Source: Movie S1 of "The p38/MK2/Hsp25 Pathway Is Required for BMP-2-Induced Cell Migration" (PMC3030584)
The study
The authors work with C2C12 cells, a mouse mesenchymal cell line, and with mouse embryonic fibroblasts. They add the growth factor BMP-2, block or remove the kinase p38 and related proteins, and test what this does to the actin cytoskeleton and to cell movement.

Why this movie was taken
It is the condition without BMP-2 in the cell-tracking assay, to be compared with a companion movie of cells given 3 nM BMP-2. Cells were grown on coverslip-bottom plates, serum-starved for 16 h and kept at 37°C with CO2. There is one panel, a greyscale image that looks like transmitted light; no fluorescent marker is mentioned. The caption gives one image every 5 min for 16 h, typically 4 Z-sections; the clock printed in this file runs from 0 to 740 min, so the file may not show the whole recording or every time point. Scale bar 50 µm. For the analysis, the position of each nucleus was marked in each frame.

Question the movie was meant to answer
How much, and in what way, do single C2C12 cells move and change shape over several hours without added BMP-2?

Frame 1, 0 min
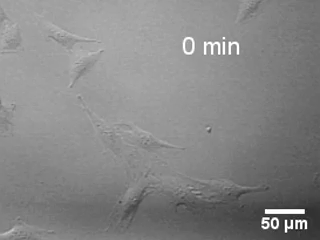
These are C2C12 cells, mouse mesenchymal progenitors that can become muscle or, under BMP-2, bone-like cells, crawling singly on a flat surface. In such cells generally, Rac- and Cdc42-driven actin polymerisation pushes the membrane forward, integrin adhesions grip the substrate, and myosin II contraction pulls the body along and frees the rear. Serum normally supplies growth factors and lysophospholipids that stimulate this cycle. After 16 h of starvation, and with no BMP-2 added, the movie tests how much protrusion and displacement the cells sustain by themselves, the baseline against which BMP-2 signalling to actin, possibly through p38, will be judged.

At the start the cells are firmly attached and look healthy: they lie flat, with spindle or triangular bodies, and none is rounded for division or death. Many end in narrow tapered processes, one about 40 µm long on the large lower cell, rather than in an obvious broad lamellipodium, although very thin lamellae could be missed in this unlabelled, low-contrast image. The cells are sparse, with open substrate to explore, but several in the centre overlap or touch, so contact could influence their movement. A single frame cannot tell whether a process is an advancing front or a trailing tail; movement of the cell body will decide that.

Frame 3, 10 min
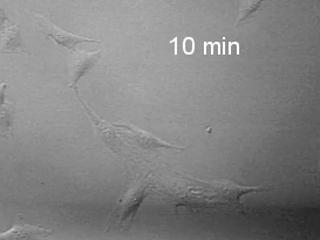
The starved cells are remodelling their edges quickly while their bodies hardly move, so actin-driven protrusion continues without serum or added BMP-2. The upper process of the central cell lengthens by roughly 10-15 µm in 10 min, and its tip now meets or nearly meets the lower tip of the small triangular neighbour. At over 1 µm/min this fits polymerisation pushing a narrow front, so this process is exploring rather than being a trailing tail, at least for now. The neighbour broadens along its upper side, probably by spreading a thin lamella. A cell at the left edge loses a side spur and raises a new process, though part of it lies out of view.

On the large lower cell, the blunt end of the long process becomes thin and faint, and a short side branch extends beneath its base. Adhesion is probably being rearranged there, without net advance. Whether any of these protrusions gains enough traction to pull the body is still open.

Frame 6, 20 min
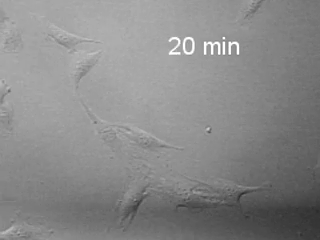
The starved cells are now withdrawing or thinning some narrow processes while their bodies stay almost in place, so protrusion without added BMP-2 is reversible and so far yields little travel. The thick part of the central cell's upper process pulls back by roughly 10-15 µm, about as fast as it grew, and a gap opens between it and the triangular neighbour; only a trace of a thread may remain across it. The neighbour loses the small foot at its lower tip and narrows along one side. Contact inhibition, in which touching cells collapse their protrusions, would fit this, but so would a weakly anchored tip yielding to myosin II tension.

Elsewhere the ends change little: the lower spindle cell keeps its thin tails and the upper-right cell's tip draws back by a few µm at most, so the clearest withdrawal is at the former contact. One event cannot separate contact from tension. The process I called exploratory was not a stable front here. At the left edge, one cell's new process has thickened into a blunt, knobbed end, while the large lower cell keeps its long process.

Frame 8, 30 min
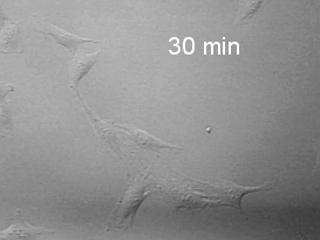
The cells are re-extending and reinforcing parts of their edge while the cell bodies barely shift, so protrusion and retraction still cycle without added BMP-2. The central cell's upper process again bridges the gap to the triangular neighbour, which has regrown a small foot at its lower tip. This return along the same path weakens the idea that contact inhibition is steering the process away. A thin membrane thread left in place could have guided it, or focus may have exaggerated the earlier gap.

In the large lower cell, the long process ends in a small, thin fan reaching a few µm further, probably new actin-driven spreading. Below its base, the fine side branch is no longer visible, and a smooth concave edge now runs to a sharp corner. Such arcs generally form where actomyosin tension pulls membrane between adhesions, suggesting that the corner is anchored. The upper left-edge cell keeps the flat lower margin it has had since the start.

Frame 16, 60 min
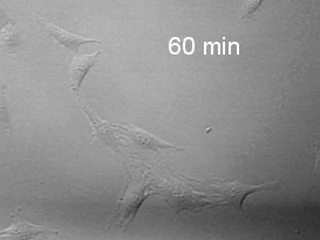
Over this half hour the starved cells keep reshaping their edges, but most bodies still travel little. The central cell's upper process stays joined to the triangular neighbour and thickens until about 50 min, when it also begins to put out a side branch just short of the junction. By 60 min its tip has drawn back slightly, leaving a narrow gap, while the neighbour's lower tip has lengthened by a few µm. Contact lasting tens of minutes before a partial withdrawal argues against immediate collapse on touching; tension across a weak attachment is a plausible cause.

The large lower cell fills in the angle between its long process and the anchored corner. Its concave edge becomes a broader, smooth arc, as expected when spreading membrane is held under actomyosin tension between two adhesions. The process tip gains only a few µm, so this front is persistent but slow.

At the left edge, the lower cell withdraws its knobbed process and largely leaves view, perhaps the clearest displacement so far. The upper one loses its flat lower margin between 50 and 60 min, so that spreading was also temporary.

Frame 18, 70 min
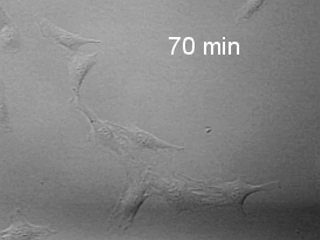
Both cells at the junction are extending, while their nuclei hardly move, so edge activity without added BMP-2 still yields little travel. The triangular cell's lower end stretches by roughly 10 µm into a narrow stalk that closes the gap. A small splayed foot lies at its tip, and probably belongs to the central cell, whose process had already put out a side branch here by 60 min; the central process is splitting its end rather than simply withdrawing. Contact is thus renewed from both sides. The triangular cell's opposite corner draws back a few µm, perhaps the start of polarisation along this axis.

The large lower cell's long process ends in a blunter, slightly wider tip without clear advance, consistent with local spreading on new adhesions. The arc below it persists, and a fine strand still trails from its corner, supporting anchorage there. The uppermost cell draws in its faint left-hand tail by several µm, leaving a broader, thin end, while the upper-right cell's tip extends a few µm.

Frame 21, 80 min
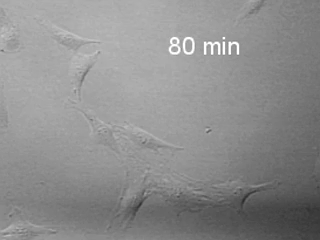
The starved cells keep trading extension for retraction at their ends, and the nuclei still barely shift over 10 min, although the central cell's has crept about 7 µm since the start. Its process now ends in a clear fork, which includes the splayed foot seen at the junction and points past the triangular cell. Splitting an end in this way lets a cell test two adhesion sites at once.

The triangular cell's lower stalk holds its length and tapers to a bare tip, while its opposite upper corner reaches out by about 5 µm and ends in a small blunt knob. The body between them is now a crescent with a smooth concave side, as expected if actomyosin tension spans two anchored ends. The return of the upper corner weakens my suggestion that the cell was polarising toward its neighbour.

At the left edge, the upper cell spreads a rounded lower margin again, and a smooth, flat sheet, probably lamella, occupies the lower cell's place. The large lower cell's process and anchored arc hold over this interval, and its tip has gained roughly 15 µm since the start, so its adhesions outlast the turnover elsewhere.

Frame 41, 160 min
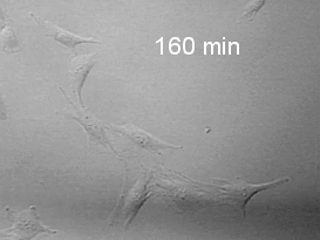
Protrusion now yields travel in at least two starved cells. The central cell's nucleus moves roughly 15 µm toward the triangular neighbour at a fairly even pace near 10 µm/h, while the spindle cell beside it shifts only a few µm and the overlap between them opens. Its forked upper process has become two thin arms, one running past the triangular cell's lower tip. The arms probably gained enough adhesion for myosin II to pull the body forward, with thin strands still tethering the rear. I called this process an unstable front at 20 min; over hours, its direction has held. Contact does not stop it, since the two cells now touch or overlap.

The lower-left cell changes from a flat spindle to a polygon with several blunt, knobbed protrusions on one side, and its nucleus moves roughly 10 µm into that side. It has several competing fronts, but they share a direction.

The large lower cell extends its long process by about 10 µm and its nucleus appears to follow by roughly 5-10 µm, while the strand from its anchored corner lengthens, suggesting tension between stable adhesions. The upper left-edge cell contracts its flat margin again.

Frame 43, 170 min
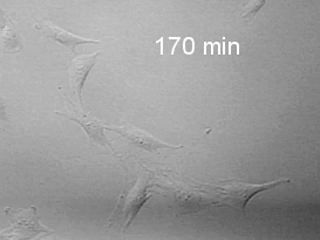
The starved cells mostly rearrange their ends in this interval. The central cell's nucleus shifts only about 2 µm, but that is the pace of the previous hour, so ten minutes is too short to show that its advance has stopped. Its two arms differ: the upper one, beside the triangular cell, thins to a faint trace with a small dot at its former tip, while the arm pointing away from that cell stays distinct. Competing protrusions commonly resolve this way when one keeps its adhesions and the other loses actin support. A slight focus change could also hide so thin an arm, so its loss is provisional.

The uppermost cell draws in its far left tip by roughly 10 µm, ending in a small knob, as expected when an adhesion releases under myosin II tension. The triangular cell's upper corner instead sharpens and gains a few µm.

The large lower cell keeps its long process, but the strand at its anchored corner shortens or fades. It is too thin to tell detachment of that tether from a change of focus.

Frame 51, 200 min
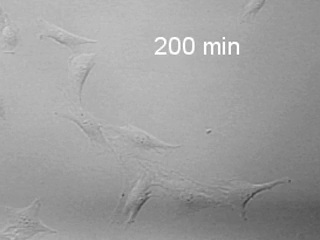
The central cell is still travelling: its nucleus advances by about 5 µm in this half hour, the same pace as before, with both arms ahead of it and the spindle cell left behind. In the other cells the nuclei move only 1-3 µm while corners are exchanged, so without added BMP-2 travel and stationary remodelling go on side by side.

The large lower cell extends a short stalk, roughly 5-10 µm, from its anchored corner by 190 min, ending in a small knobbed foot. This fits renewed adhesion there. The long process holds its reach, and the concave arc between the two ends persists.

The lower-left cell resolves its competing protrusions: one knob disappears after 180 min while its neighbour lengthens into a tapered process. Local loss of adhesion or actin support probably decides this. The uppermost cell gains a lower left corner.

The central cell's upper arm was clear again at 190 min before fading, so its apparent loss at 170 min was probably a focus effect.

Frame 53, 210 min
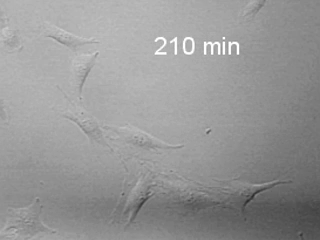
The starved cells are shifting adhesion from one end to another; ten minutes shows only a 1-2 µm step of the central nucleus, in line with its continuing advance, and no clear travel elsewhere. In the central cell the two arms trade places: the arm pointing away from the triangular cell draws back by several µm, while the upper arm is again a distinct fine line past that cell's lower tip. This weakens my reading at 170 min that the away-pointing arm was winning, and shows that the body can keep moving while the arms ahead of it are exchanged. A changed focal plane may sharpen the upper arm, but it would not readily explain the other tip's shift.

The uppermost cell draws in the knob at its new lower left corner by several µm, probably as a young adhesion yields to myosin II tension. The lower-left cell also pulls its far side inward, exposing a new corner. Meanwhile the triangular cell's upper corner sharpens into a knobbed tip, and the spindle cell's free end lengthens by a few µm.

The large lower cell keeps its long process and tense arc, but the stalk below its anchored corner thins, leaving a dot, perhaps a retraction remnant.

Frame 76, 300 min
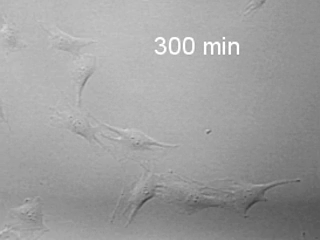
The central cell keeps travelling, so a starved cell can sustain movement for hours without added BMP-2. Its nucleus shifts roughly 12 µm away from the spindle cell, at about 8 µm/h, and slows only near 300 min. The side with the away-pointing arm broadens into a frayed margin with short projections, while the upper arm is gone or barely traceable by 300 min. This restores my 170 min reading over the one at 210 min: the away side won, probably because it built enough adhesion for myosin II to pull on.

As the cells separate, two thin arms stretch between the central and spindle cells. The spindle's nucleus shifts a few µm the same way, perhaps under their pull. The triangular cell lengthens its stalk to meet the central cell and loses its knobbed upper tip. The lower-left cell's nucleus also moves, by roughly 10 µm toward its former knobbed corner.

The large lower cell extends its process by roughly 10 µm and gains a spur that splits the arc, probably a new anchor. Nucleus-like areas near both ends suggest that this “cell” may be two overlapping cells.

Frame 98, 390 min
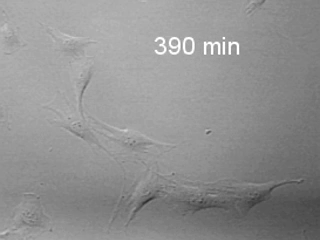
The central cell's long advance has ended, and the starved cells again pull more on their ends than they travel. Its nucleus stays near where it was at 300 min, while its frayed margin resolves into a few long, thin arms and its rear draws out into a fine tail toward the lower cells. It is probably held between opposing adhesions, so myosin II tension stretches it rather than moves it. The spindle cell's nucleus instead shifts about 7 µm toward the central cell along their connecting arms, consistent with traction through them or simply its own crawling.

The triangular cell steadily extends its stalk by roughly 15 µm, until it meets or overlaps the central cell, its nucleus follows by about 5 µm and its body narrows; contact still does not trigger retraction.

In the large lower group, the new spur is lost. From about 340 min the thick body edge draws away from the anchored corner, leaving a pale, ragged flap that still reaches about as far, so the attachment thins but is not clearly released. The long process still holds and gains a few µm. Separate nucleus-like areas remain along this mass, strengthening the case for overlapping cells.

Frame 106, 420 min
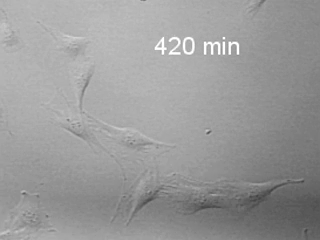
The starved cells keep turning over their corners while their nuclei stay almost fixed, so the stalled state described at 390 min continues. The central cell remains stretched between its thin arms and rear tail, consistent with balanced traction. The spindle cell's upper arm advances by a few µm until its tip again meets the triangular cell's stalk, yet its nucleus does not follow.

The uppermost cell thins its right-hand corner to a knob-tipped thread by 410 min, then loses it by 420 min, as expected when myosin II tension overcomes a last adhesion. The upper left-edge cell gives up its side corner slightly earlier. In the lower-left cell, the flat upper margin becomes two knobbed corners with a concave edge between them, probably new anchors under tension.

In the lower group, the ragged flap beneath the far cell gains a small knob at 410 min that is gone at 420 min, though its pale outline still reaches nearly as far; this is flickering at a thin edge rather than a clear withdrawal. The long process holds and straightens, still the most durable adhesion here.

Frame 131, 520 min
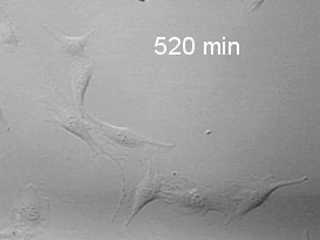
Without added BMP-2, the spindle cell now moves its nucleus roughly 10 µm toward the central cell, mostly late in the interval, while its far tip hardly shifts. The body therefore slides forward between held ends and the rear narrows into a longer tail, probably through actomyosin pulling on the forward arms. The central cell's nucleus stays put, so its stall continues.

In the lower group, distinct nuclei now show at three points, making overlapping cells very likely; the "large cell" of my early notes was probably more than one. The far cell keeps its long process but adds a knobbed spur on its upper side by about 470 min, which becomes a faint fan. Below, the ragged flap at its old anchored corner narrows from about 470 min into a thin stalk that lengthens away from the body. The old anchor is becoming a trailing tail behind a body oriented along the long process.

The uppermost cell rebuilds its lost right-hand corner by 520 min, with a concave edge suggesting renewed tension. The lower-left cell replaces its two knobbed corners with a rounded, thin margin after 500 min, and its nucleus moves roughly 5-8 µm toward that margin.

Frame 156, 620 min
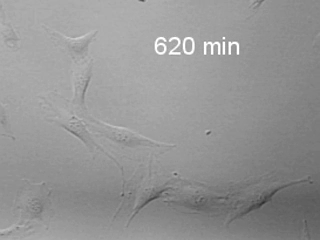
Most starved cells still pull on their ends more than they travel, even after ten hours without added BMP-2; the exception is the lower-left cell, whose nucleus moves roughly 10 µm toward its broad, thin margin. That cell re-forms corners with concave edges on the way, so its rounded outline was temporary but its direction was not.

In the lower group, the far cell splays its long process into a small foot from about 550 min, which becomes two knobs by 620 min. Its thin rear stalk thickens into a tapered tail and its nucleus shifts by perhaps 5 µm. Opposed adhesions probably draw it into a spindle. In the overlapping middle cell, the nucleus with its granules lurches about 12 µm toward the far cell between 550 and 560 min and has slid back by about 600-620 min. A fast move that reverses looks like a body pulled between anchors, not like crawling, though which cell pulls is a guess.

The central cell's tail is a distinct, continuous strand that passes small knobs and runs on into the thin process beside the lower cells, while its nucleus stays put, supporting the idea that rear adhesion restrains it. The spindle cell's nuclear advance also pauses. The triangular cell extends its upper end to meet or overlap the uppermost cell, again without visible recoil.

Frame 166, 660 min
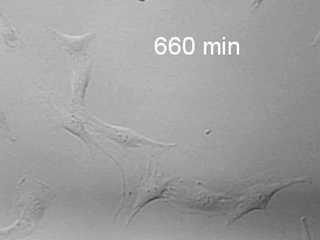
The starved cells still reshape their anchors far more than they travel. In the lower group, the far cell draws out a sharp new corner beneath its nucleus, mostly in the last 10 min, with concave edges running to its front and tail. It goes from spindle to three-cornered, as expected if a new adhesion holds while myosin II tightens the edges around it. Its long process still holds, though the two knobs at its tip reduce to a single narrow end. The cell nearest the spindle cell shows more distinct thin arms reaching up, probably new protrusion.

The central cell's tail still runs unbroken into the lower group, a tether that has now lasted hours. Its leading arms look fainter, and neither its nucleus nor the spindle cell's advances clearly. The triangular and uppermost cells stay in contact or overlap without recoil. The lower-left cell squares off by 640 min, then rounds one side, so its corners remain short-lived.

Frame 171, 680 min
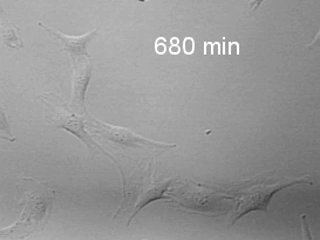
The spindle cell is advancing again without added BMP-2: its nucleus slides roughly 3-4 µm toward the central cell, mostly in the first 10 min, while its far tip stays in place. The body again moves between held ends, as actomyosin pulling on the forward side would produce, so the pause noted at 620 min was temporary. The central cell's nucleus and long tail hardly change, so its stall persists.

Elsewhere the cells mainly change their anchors. The uppermost cell extends its left arm by several µm to a distinct knobbed tip, sharpest by 680 min, opposite its persistent right corner; the concave edge between them suggests shared tension. The lower-left cell forms a knobbed corner on the side that had rounded, then loses the older knob on the opposite side by 680 min, another exchange of adhesions without clear travel.

In the lower group, the far cell's new corner holds while its tail draws in slightly, supporting real anchorage there. The tip of its long process appears forked again.

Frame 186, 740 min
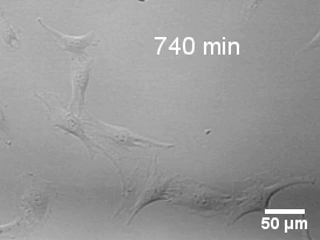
The central cell's long stall is easing without added BMP-2: its nucleus shifts perhaps 3 µm away from the lower group, and its leading arm and corner advance by about 5 µm. Its tail thins, mostly after 720 min, while a short spur becomes distinct at the rear of the body. Rear adhesion is probably weakening under myosin II tension, though the last image is softly focused and the tail still reaches the lower group. The spindle cell's nucleus holds still.

The far cell gains a few µm at its process tip, and the edge below bows inward more steeply with little nuclear movement, as expected of contraction between held anchors. A left-edge cell loses its knobbed corner, while the uppermost cell extends its left arm by about 5 µm and adds a right-hand spur.

At the end of this file, the baseline is constant edge turnover with slow travel in bouts: the central cell's nucleus, the most mobile together with the lower-left cell's, ends about 45 µm from its start after 12 h, nearly all of it gained before 300 min.

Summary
Starved C2C12 cells turn actin-driven protrusion into travel when a front keeps its grip and myosin II can move the body against rear adhesion; those molecular roles are known from other cells, not imaged here. From 0 to 80 min, processes grew and retracted by up to about 15 µm in 10 min while most nuclei crept only a few µm. The central cell then advanced in one long bout, at roughly 8-11 µm/h from about 80 to nearly 300 min, and stalled for hours between thin leading arms and a long tail. The spindle cell followed, mostly between 200 and 520 min, its body sliding further than its rear tip. The lower-left cell exchanged corners repeatedly, yet moved in one direction in bouts, with a pause at about 300-420 min. The far cell advanced slowly behind one lasting process, and its old side anchor became its tail.

Net nuclear shifts over the file are about 45 µm (central), 40-45 µm (lower-left), 30-35 µm (far) and 30 µm (spindle). Stationary debris shifted under 4 µm, so this is not stage drift. I saw no division or death.

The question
The movie answers this partly. Without added BMP-2, cells change shape constantly but travel slowly and in bouts: net nuclear displacement runs from about 15-20 µm (triangular and uppermost cells) to 45 µm in 12.3 h, or 1-4 µm/h, although the central cell kept near 10 µm/h for over three hours. This fits the discontinuous movement described for fibroblasts, with transient protrusions and narrow tails (PMC10881163), and the basal random migration of unstimulated C2C12 cells (PMC4071339). Shapes alternate among spindle, triangular and many-cornered forms. Most fronts are narrow processes; the lower-left cell is the exception, with a broad, thin margin in the later hours. Frames at 0, 80, 300, 520 and 740 min show the travel; 0-80 min shows edge turnover with little of it.

Limits are the few cells, overlap in the lower group, low contrast, truncated view of edge cells and a file shorter than 16 h. In the companion with 3 nM BMP-2, a rough comparison of seven nuclei gives about 10 to 70 µm over the same time. The ranges overlap widely, so one field of each does not establish the BMP-2 effect; that needs many tracked cells.

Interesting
1. The far cell's process persisted while others turned over: its tip advanced about 60 µm, from 0 through 80, 200, 520 to 740 min, and its nucleus followed by roughly 30 µm. It was a slow front as well as a durable anchor, and may hold stable polarity without added growth factor. I am confident of the advance, not the cause. Test: image paxillin and active Rac, or inhibit PI3K, which BMP-2 uses to drive lamellipodia in these cells (PMC4071339).

2. Touching cells did not visibly recoil, and the triangular, central and spindle cells stayed joined or overlapping. Contact inhibition may be weak here, or cadherin contacts may stabilise processes. I am moderately sure, since focus hides thin gaps. Test: label membranes and N-cadherin, then block it.

3. The spindle cell moved in the central cell's direction along connecting arms, but much of its shift came after the central cell had stalled. This could be delayed pulling, guidance along a deposited trail, or coincidence; with one pair, confidence is low. Test: cut the arms by laser, measure traction forces, or seed cells on decellularised tracks.

4. The middle cell's nucleus lurched about 12 µm toward the far cell between 550 and 560 min, then slid back. I am fairly sure of the event, less of its cause; a tug between overlapping cells or between the cell's own anchors would fit. Test: label nuclei and myosin II at one-minute intervals.

